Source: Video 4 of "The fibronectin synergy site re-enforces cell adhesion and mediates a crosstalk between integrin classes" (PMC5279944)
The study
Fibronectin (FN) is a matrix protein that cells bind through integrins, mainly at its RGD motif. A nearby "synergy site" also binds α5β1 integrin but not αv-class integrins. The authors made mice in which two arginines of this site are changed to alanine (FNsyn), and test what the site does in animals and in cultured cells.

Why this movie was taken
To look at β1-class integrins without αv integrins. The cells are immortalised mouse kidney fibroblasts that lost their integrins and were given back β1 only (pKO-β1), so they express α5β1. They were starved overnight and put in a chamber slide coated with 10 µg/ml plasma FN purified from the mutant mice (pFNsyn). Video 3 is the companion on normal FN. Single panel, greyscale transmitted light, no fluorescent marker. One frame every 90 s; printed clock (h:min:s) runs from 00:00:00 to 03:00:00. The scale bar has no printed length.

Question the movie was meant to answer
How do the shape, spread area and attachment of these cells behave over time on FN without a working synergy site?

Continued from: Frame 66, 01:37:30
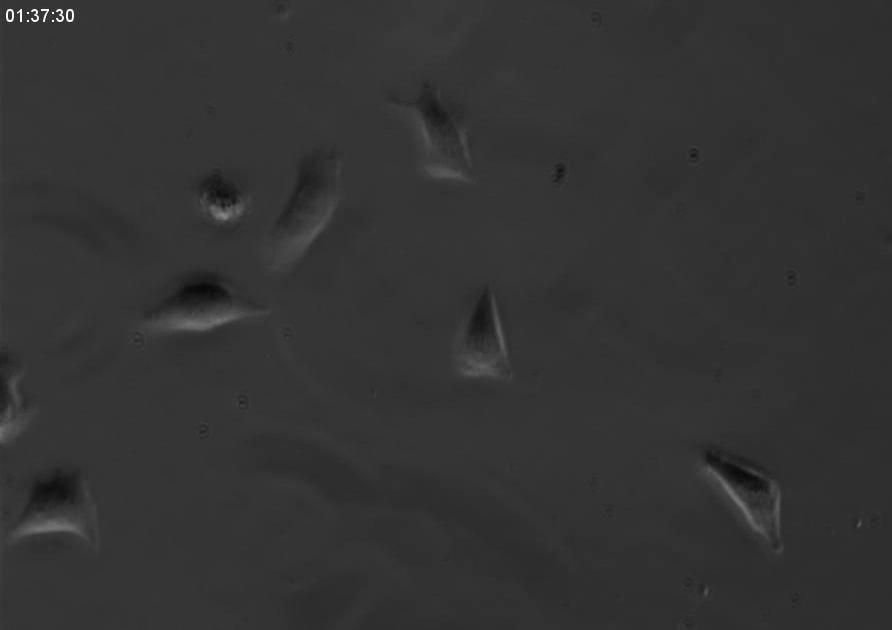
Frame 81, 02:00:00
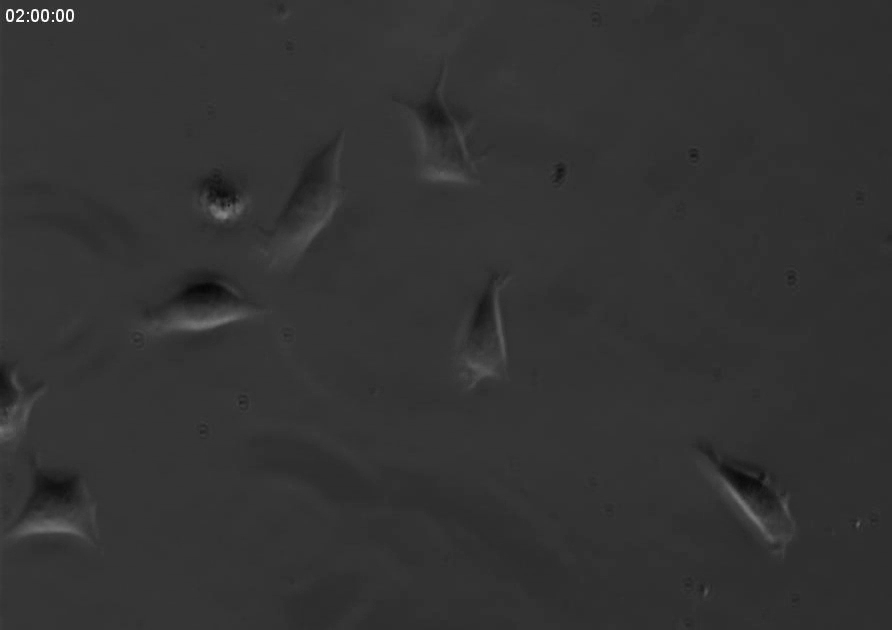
By two hours these cells are mostly exchanging anchors instead of gaining area: α5β1–RGD adhesions keep them attached and polarised, but individual contact sites keep changing. The upper paired cell shows this best. Its blunt end narrowed from about 01:45 into a long tapered point, so the lamella-like edge I described was temporary, and myosin tension probably drew the cell toward a smaller set of held adhesions.

The uppermost cell extended a thin process by 01:52:30 and still holds it, while its basal corners stay put. The central cell kept its apex but lost a basal corner by 01:57, narrowing its base, then put out small forked projections at both ends, probably searching for replacement sites. The isolated cell's flank corner sharpened and then filled in as its lower end broadened and sprouted short projections.

The spindle and the lower corner cell's arched base largely hold, and the granular cell remains unspread. No spread cell detached, so losing the synergy site does not prevent attachment under these cells' own contraction, at least over this period.

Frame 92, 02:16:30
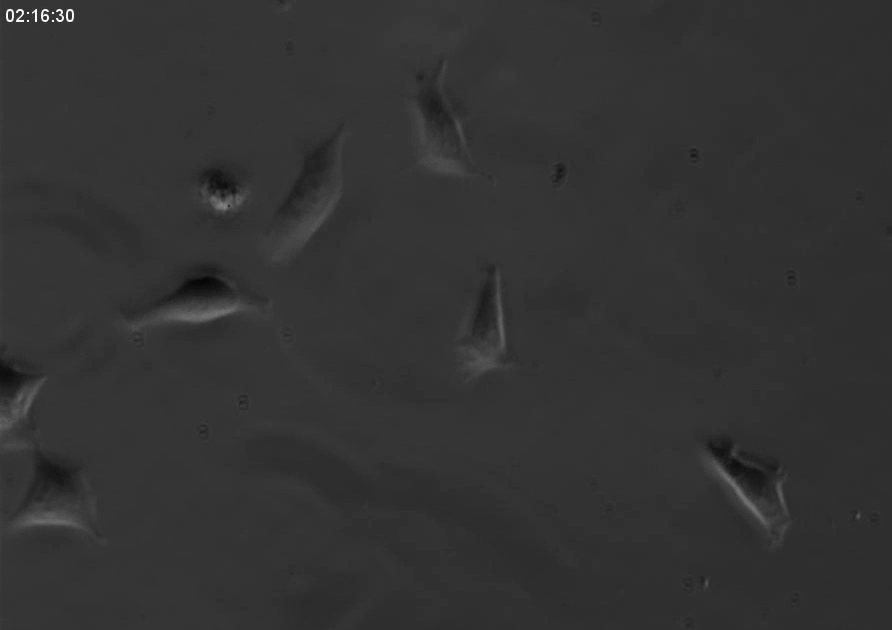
Losing an anchor does not cost these cells their attachment: α5β1–RGD contacts can fail and be rebuilt within minutes. The central cell narrowed by 02:06, then pulled in to about four-fifths of its length and became knobbly at 02:09–02:10:30. By 02:16:30 it had regained its narrow apex and splayed base. Probably basal adhesions gave way under myosin tension while the apical one held, then actin protrusion set new contacts. A contractile pulse that released them could look the same.

The isolated cell cycled similarly, withdrawing its flank to a narrow spindle by about 02:06, then re-extending an angular flank. The uppermost cell lost its side branch and narrowed, but from 02:10:30 it pushed a thin tail out beyond one basal corner, shortened it, and extended it again, probably probing for a new contact there.

The spindle also extended and sharpened one tip. The lower corner cell sends a thin process from its apex toward the cell at the field edge, which has broadened toward it. From about 02:01:30 the two meet or nearly meet from time to time, but no lasting link has formed. The granular cell remains unspread.

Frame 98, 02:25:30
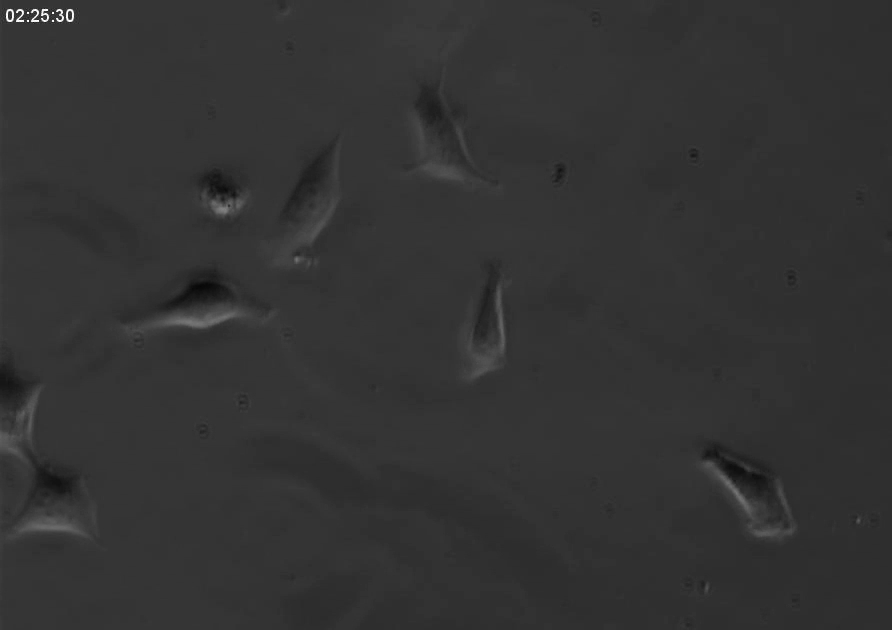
The lower corner cell and the cell at the field edge now appear joined, where earlier they only met intermittently. A thin strand between them at 02:18 had thickened by 02:24–02:25:30, with smooth concave edges on both sides. Such arcs suggest the junction carries tension from both cells, perhaps through cadherin contacts, though simple overlap of their protrusions cannot be excluded.

The uppermost cell strengthened its base: from about 02:22:30 the thin tail thickened into a tapered corner, and an opposite corner returned by 02:25:30. The probing tail has therefore probably become an anchor, as new α5β1–RGD adhesions formed along it and let the cell body fill in behind.

Elsewhere, anchors keep turning over. The central cell lost much of its splayed base but kept its apex, and the isolated cell narrowed by 02:21, put out knobby projections, then squared its lower end. Small knobs appeared at the upper paired cell's lower end, perhaps retraction blebs. The spindle holds and the granular cell remains unspread.

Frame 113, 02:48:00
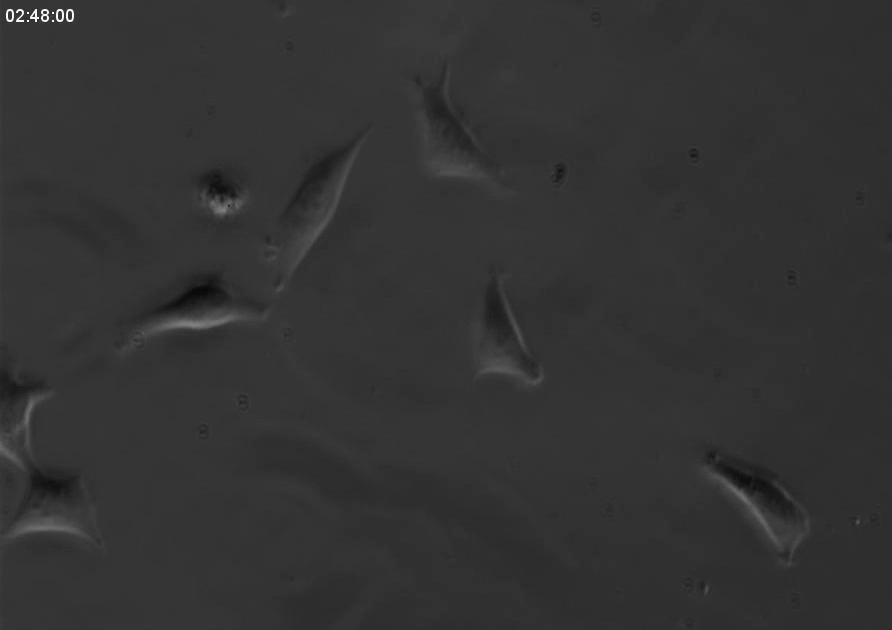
The upper paired cell now elongates in both directions, showing that α5β1–RGD adhesions still support new extension late in the recording. Its lower end stayed broad and ragged until about 02:36, while its upper tip sent out a thin, curved process that the body then followed. From 02:40:30 a slender process also grew from the lower end, and by 02:48 it had become a sharp point close to the spindle's tip, leaving the cell roughly a quarter longer. Probably actin protrusion set new anchors at both ends and myosin tension drew the body between them; no contact with the spindle is clear. Small knobs remain beside the narrowed end, perhaps remnants of its retracted ragged edge.

The central cell rebuilt its triangle from about 02:36, extending a basal corner well out to one side of its kept apex. Conversely, the uppermost cell's returned basal corner was gone by 02:30, so that recovery was brief, although the opposite corner held. The isolated cell narrowed, then regained a rounded flank and small pointed tail.

The field-edge pair keeps its tensed junction, no spread cell detached, and the granular cell remains unspread.

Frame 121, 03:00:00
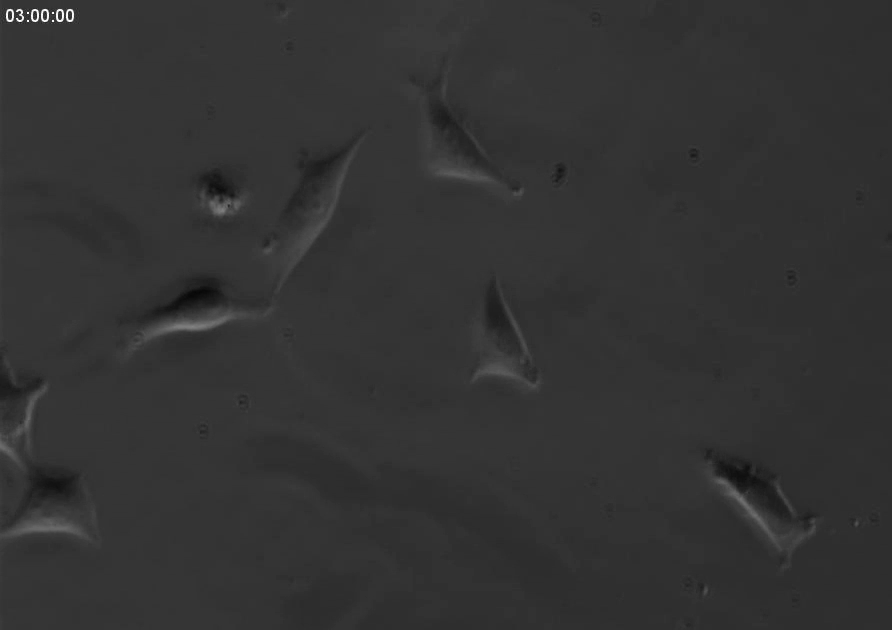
The isolated cell ends the recording by replacing one anchor with two, so adhesion through α5β1 and RGD remains dynamic at three hours. Its pointed tail rounded off by 02:49:30, and that end turned broad and scalloped at 02:52:30. By 02:58:30 a flank corner had grown out, leaving two prongs with an inward-curving edge between them. Actin protrusion probably sampled the fibronectin widely before myosin tension sharpened the edge around the adhesions that held.

The upper paired cell's lower process appeared to reach the spindle's tip at 02:49:30–02:51, stood apart again at about 02:55:30–02:57, and met it once more at 03:00. Contact is therefore likely but unsteady, and overlap remains possible. The cell also sprouted a flank corner. The spindle's body thickened slightly while its tip stayed drawn out. The uppermost cell sharpened its remaining basal corner, and the central cell kept its triangle.

The granular cell never spread. The others remain attached without the synergy site. Set beside the normal-fibronectin companion, where settled cells flattened within 12 minutes, what stands out is the slow start and the missing ring-shaped lamella; by three hours cells on both substrates are pointed and still exchanging anchors.

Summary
These fibroblasts hold fibronectin mainly through α5β1 bound to RGD, without the synergy contact or αv integrins. From other work, the synergy site lets this bond strengthen under tension (PMC9265582), and bound integrins promote actin protrusion and transmit myosin pull; here those steps are inferred from cell shape. The cells landed round and stayed unspread at 12 min, some with blebbing or probing surfaces. The field-edge and uppermost cells began to extend at 13–21 min. The central cell became a tensed triangle by 37:30, and the lower paired cell a spindle by 61:30. The isolated cell blebbed for over an hour, polarised at 75 min and was elongated by 97:30. After that, cells mostly exchanged anchors: protrusions formed corners, some held while myosin probably straightened the edges between them, and others failed. The central cell contracted at about 2:09 and had re-extended by 2:16:30. By three hours all but the granular cell had spread into pointed or angular shapes, and no spread cell had detached.

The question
Without a working synergy site, the cells attach and spread, but slowly and unevenly: round at 12:00, mixed at 01:01:30, and mostly elongated or polygonal at 02:00:00 and 03:00:00. The central cell's outlined area grew about 1.5- to 1.9-fold by an hour, depending on where the edge is drawn, with little further gain; most other spread cells ended near twice their round area. Sheet-like protrusions were one-sided and brief, and no cell was ringed by a lamella. Attachment persists, although individual anchors turn over.

Video 3, the same cells on normal fibronectin, differs mainly at the start. There, thin lamellae surround cells from about 4:30, and all six settled cells are flattened or ringed by 12:00; long spindles are present by about an hour. Later the two movies converge on pointed, changing shapes. The comparison supports delayed and less sheet-like early spreading without the synergy site. It rests on one field of six to eight cells each, with different focus and no adhesion marker, and attachment was not challenged by external force.

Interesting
1. The isolated cell blebbed for over an hour, then spread. Too few early bonds to restrain cortical contraction could explain this, as could slow recovery from cell preparation. On normal fibronectin two cells also fell back into a knobbly, blebbing state before spreading again, but only after making an early lamella, so blebbing itself is not specific to the mutant. Confidence is moderate for the switch, low for the cause. Adding Mn²⁺ to activate integrins, or mild myosin inhibition, should shorten the delay if the first idea holds.

2. Corners were lost and replaced within minutes while the cells stayed attached. Redundant anchors may share load, so that one failure is tolerated. Cells on normal fibronectin also withdrew edges and regained them, so whether turnover is faster here is unknown. Confidence is high for corner turnover, moderate for adhesion turnover. Imaging paxillin with traction forces on both fibronectins would show whether anchors fail under load and whether synergy prolongs their life.

3. Neighbours appeared to join: the field-edge pair met on and off from about 2:01:30 and had a thick junction from about 2:24, while the upper paired cell touched the spindle only intermittently from 2:49:30. Cell–cell contact might supplement matrix anchorage, but chance overlap is possible, and cells on normal fibronectin also touch. Confidence is moderate for the first pair, low for function. Cadherin imaging and cutting the junction with a laser would test for adhesion and tension.

